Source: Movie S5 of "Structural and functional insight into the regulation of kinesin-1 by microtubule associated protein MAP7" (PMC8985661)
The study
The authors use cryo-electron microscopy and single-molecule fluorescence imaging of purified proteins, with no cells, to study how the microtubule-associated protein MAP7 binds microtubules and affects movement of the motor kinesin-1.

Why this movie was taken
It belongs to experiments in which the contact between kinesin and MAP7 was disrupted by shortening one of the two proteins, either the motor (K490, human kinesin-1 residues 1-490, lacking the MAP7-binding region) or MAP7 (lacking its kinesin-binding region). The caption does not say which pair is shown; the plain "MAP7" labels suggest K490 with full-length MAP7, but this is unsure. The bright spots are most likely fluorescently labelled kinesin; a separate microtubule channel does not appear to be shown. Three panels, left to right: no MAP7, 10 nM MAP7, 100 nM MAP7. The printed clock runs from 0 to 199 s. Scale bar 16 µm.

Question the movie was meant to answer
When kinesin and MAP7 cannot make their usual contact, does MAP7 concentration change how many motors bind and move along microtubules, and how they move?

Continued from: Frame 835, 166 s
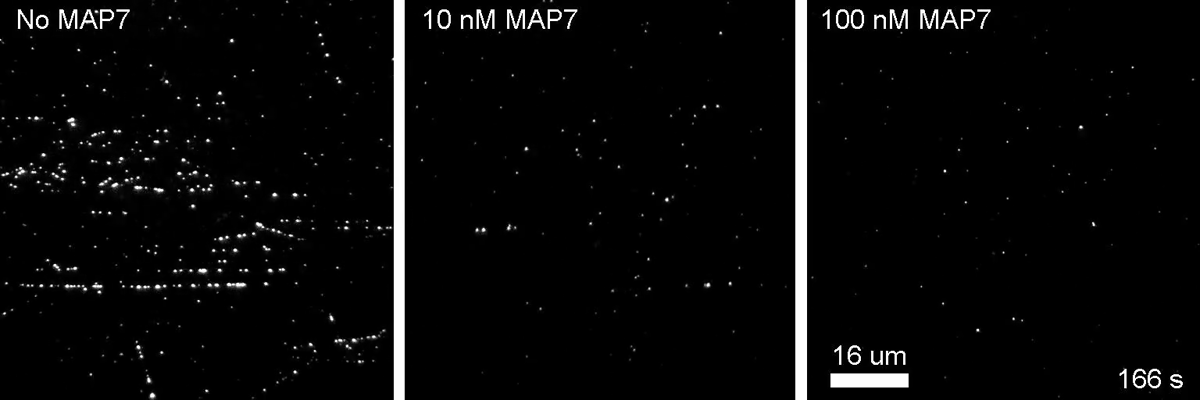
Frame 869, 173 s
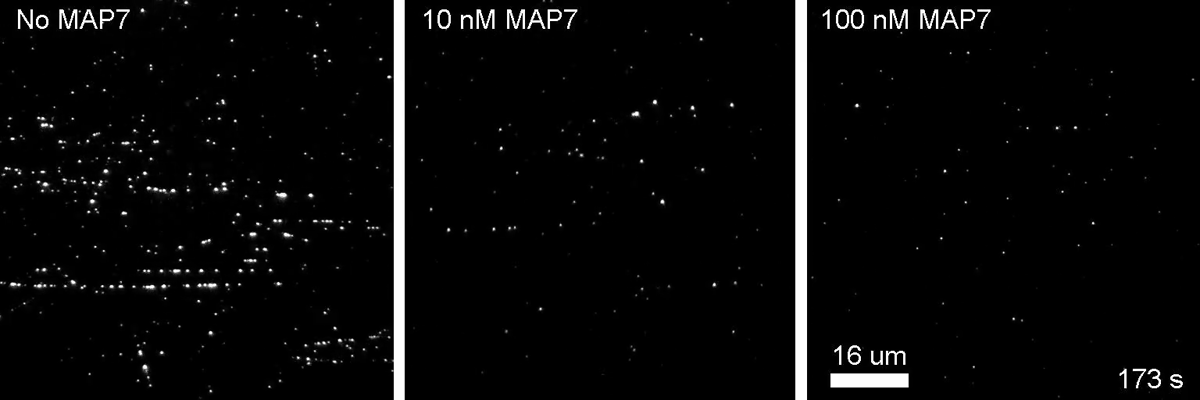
Kinesin-1 makes a sustained run at 100 nM MAP7, so motors that do land can walk at close to the normal pace. One motor advances steadily for about 4.7 µm in 7 s (0.7 µm/s), and a second appears behind it on the same line by 172 s. This supports the 83 s run and weakens the case for strong slowing, though a modest effect remains possible. Another bright spot lands by 170 s but barely advances.

At 10 nM, a lower file walks about 6 µm (0.8 µm/s) with its members still separate. On an upper track a motor goes the opposite way at a similar speed, and a brighter group, probably several motors, appears behind it near 172 s, so landing remains intermittent.

Without MAP7, a bright cluster covers about 5.5 µm (0.8 µm/s) and the lowest long row stays packed. A steep file forms between two crowded rows after about 170 s, probably on a crossing or newly settled microtubule, while the upper steep file breaks up by 173 s.

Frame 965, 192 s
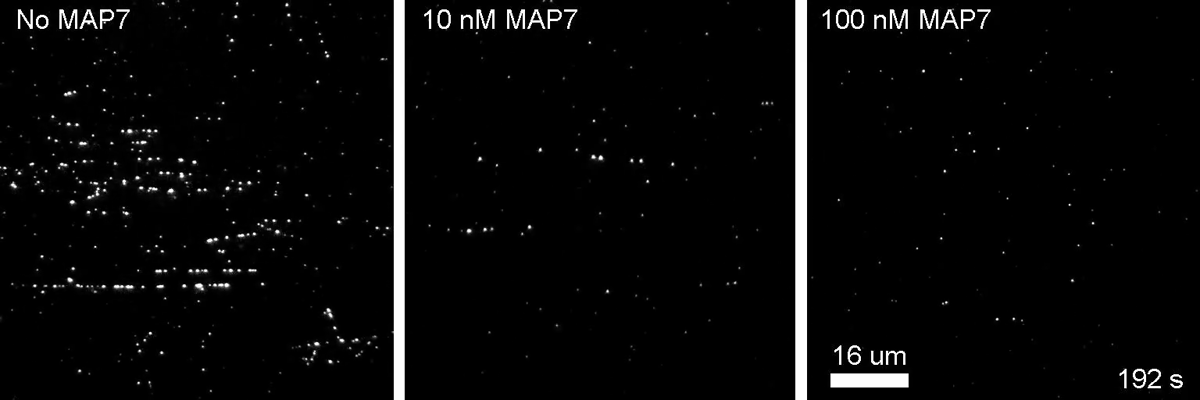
Kinesin-1 motors that manage to land at 100 nM MAP7 walk several micrometres, and tracks end there too. The bright spot that barely advanced in the last note picks up and covers about 6 µm at nearly 0.7 µm/s, then is lost by 183 s at the point where earlier motors on that line also stopped. A second goes about 6 µm at a similar pace, then holds from about 185 s, perhaps at an obstacle or track end. Two more cover 4 to 5 µm at 0.8 µm/s, near the pace in the other fields. MAP7 may slow stepping modestly, while scarce landing remains the clearer effect.

At 10 nM, one motor or small group walks about 16 µm in 19 s (nearly 0.9 µm/s). A bright group going the opposite way on another track keeps a similar pace and separates into a close pair after 186 s, so it held several motors.

Without MAP7, two bright groups climb a sloping track one behind the other at about 0.9 µm/s, against the two long lower rows. On the upper of those rows, motors again vanish at the same fixed point, supporting a plus end there, while both rows recede from behind after 183 s as refilling lapses.

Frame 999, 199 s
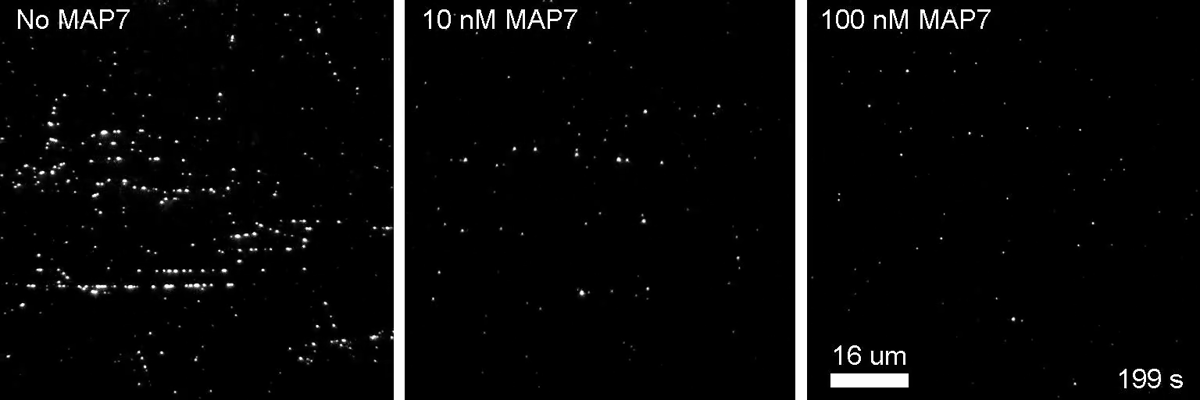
Kinesin-1 ends the movie as it began, with traffic set by how often motors land. Without MAP7, a bright pair climbs the sloping track for about 5.4 µm in 7 s (0.8 µm/s). On the upper of the two long lower rows, the rear recedes about 6 µm without refilling, while a motor follows in behind the row below. A trio higher up rounds a bend in turn and becomes a steep file, again suggesting a curved or crossing microtubule.

At 10 nM, the lower file dims and thins, but a new motor appears on or near its track by 197 s. The upper and middle tracks still carry motors the opposite way at 0.7 to 0.9 µm/s. At 100 nM, a motor walks about 3 µm at 0.8 µm/s and another sets off at 0.7 µm/s on the track that carried the longest run. A third slows from about 0.7 to 0.5 µm/s as it nears the end of its run.

Overall, MAP7 without its usual contact with kinesin probably blocks landing sites in a dose-dependent way. Motors at 10 nM walk near normal pace, while those at 100 nM are few and typically about a quarter slower, at roughly 0.7 µm/s.

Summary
Kinesin-1, the likely source of the spots, is known to step along microtubules using ATP, while MAP7 lies along the same lattice and overlaps part of its binding site. Without MAP7, motors land often and trace microtubules that are not themselves shown. About 150 motors are followed moving at any one time from start to end, though individual tracks empty and refill. They walk at about 0.9 µm/s, in opposite directions on different tracks, round the same bends all through the movie and disappear at fixed points that are probably microtubule ends (near 121 to 128 and 142 s).

At 10 nM MAP7, about 18 motors move at a time, at about 0.85 µm/s, some for 10 to 40 µm. Files come and go, as on the middle track, which is busy near 50 s, nearly empty by 125 s and busy again by 155 s. At 100 nM, only two or three motors move at a time among many spots that never shift. Runs recur throughout at typically 0.7 µm/s, mostly a few micrometres long; the longest covers about 15 µm (65 to 88 s).

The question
The movie answers most of this for one field per condition. Without their usual contact, higher MAP7 goes with far fewer moving motors, roughly eightfold fewer at 10 nM and over fiftyfold fewer at 100 nM, at a steady level from 0 to 199 s. Even per length of track that motors are seen to use, runs fall about fourfold and eightfold. This fits MAP7 blocking landing sites. Speed falls only about 4% at 10 nM and about a quarter at 100 nM (58 runs against some 2,700 without MAP7), so landing is hit harder than stepping. Intact contact gives the opposite result: in the paper's Movie S3, the longer motor K560 gains many runs at 50 nM MAP7. In other work MAP7 strongly recruited K560 but not K490, slowed K560 somewhat, and cut kinesin-3 landings about fourfold (PMC5902456). Track number could differ between fields because microtubules are not shown, and the truncated partner is unstated.

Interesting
1. A small share of motors creep at under 0.4 µm/s in every field, and at 100 nM a creeper and a normal motor use the same track within seconds (100 to 137 s). Creeping may belong to damaged or one-headed motors more than to MAP7, although such runs are proportionally commoner at 100 nM. Confidence is moderate. Imaging labelled MAP7 with the motors would show whether creepers coincide with dense MAP7.

2. Bright spots travel together for 10 to 19 µm, and some split (7 to 14 s and 186 to 192 s). Several motors may share one spot, either merely close together or physically associated. Dim spots also run far, so long runs need not mean many motors. I am fairly confident of several motors, but not of association. Counting photobleaching steps and using two-colour motors at very low concentration would separate these.

3. Motors vanish at fixed points: on one long row without MAP7 (121 to 128 and 140 to 142 s), on one track at 100 nM (131, 137 and 183 s), and at 10 nM where motors from two sides converge on one spot (about 72 s). The bright groups without MAP7 fade within a couple of seconds of arriving, so motors may wait only briefly at a plus end. Confidence is moderate, since an obstacle or crossing could look similar. Polarity-marked microtubules and kymographs of dwell time would test this.

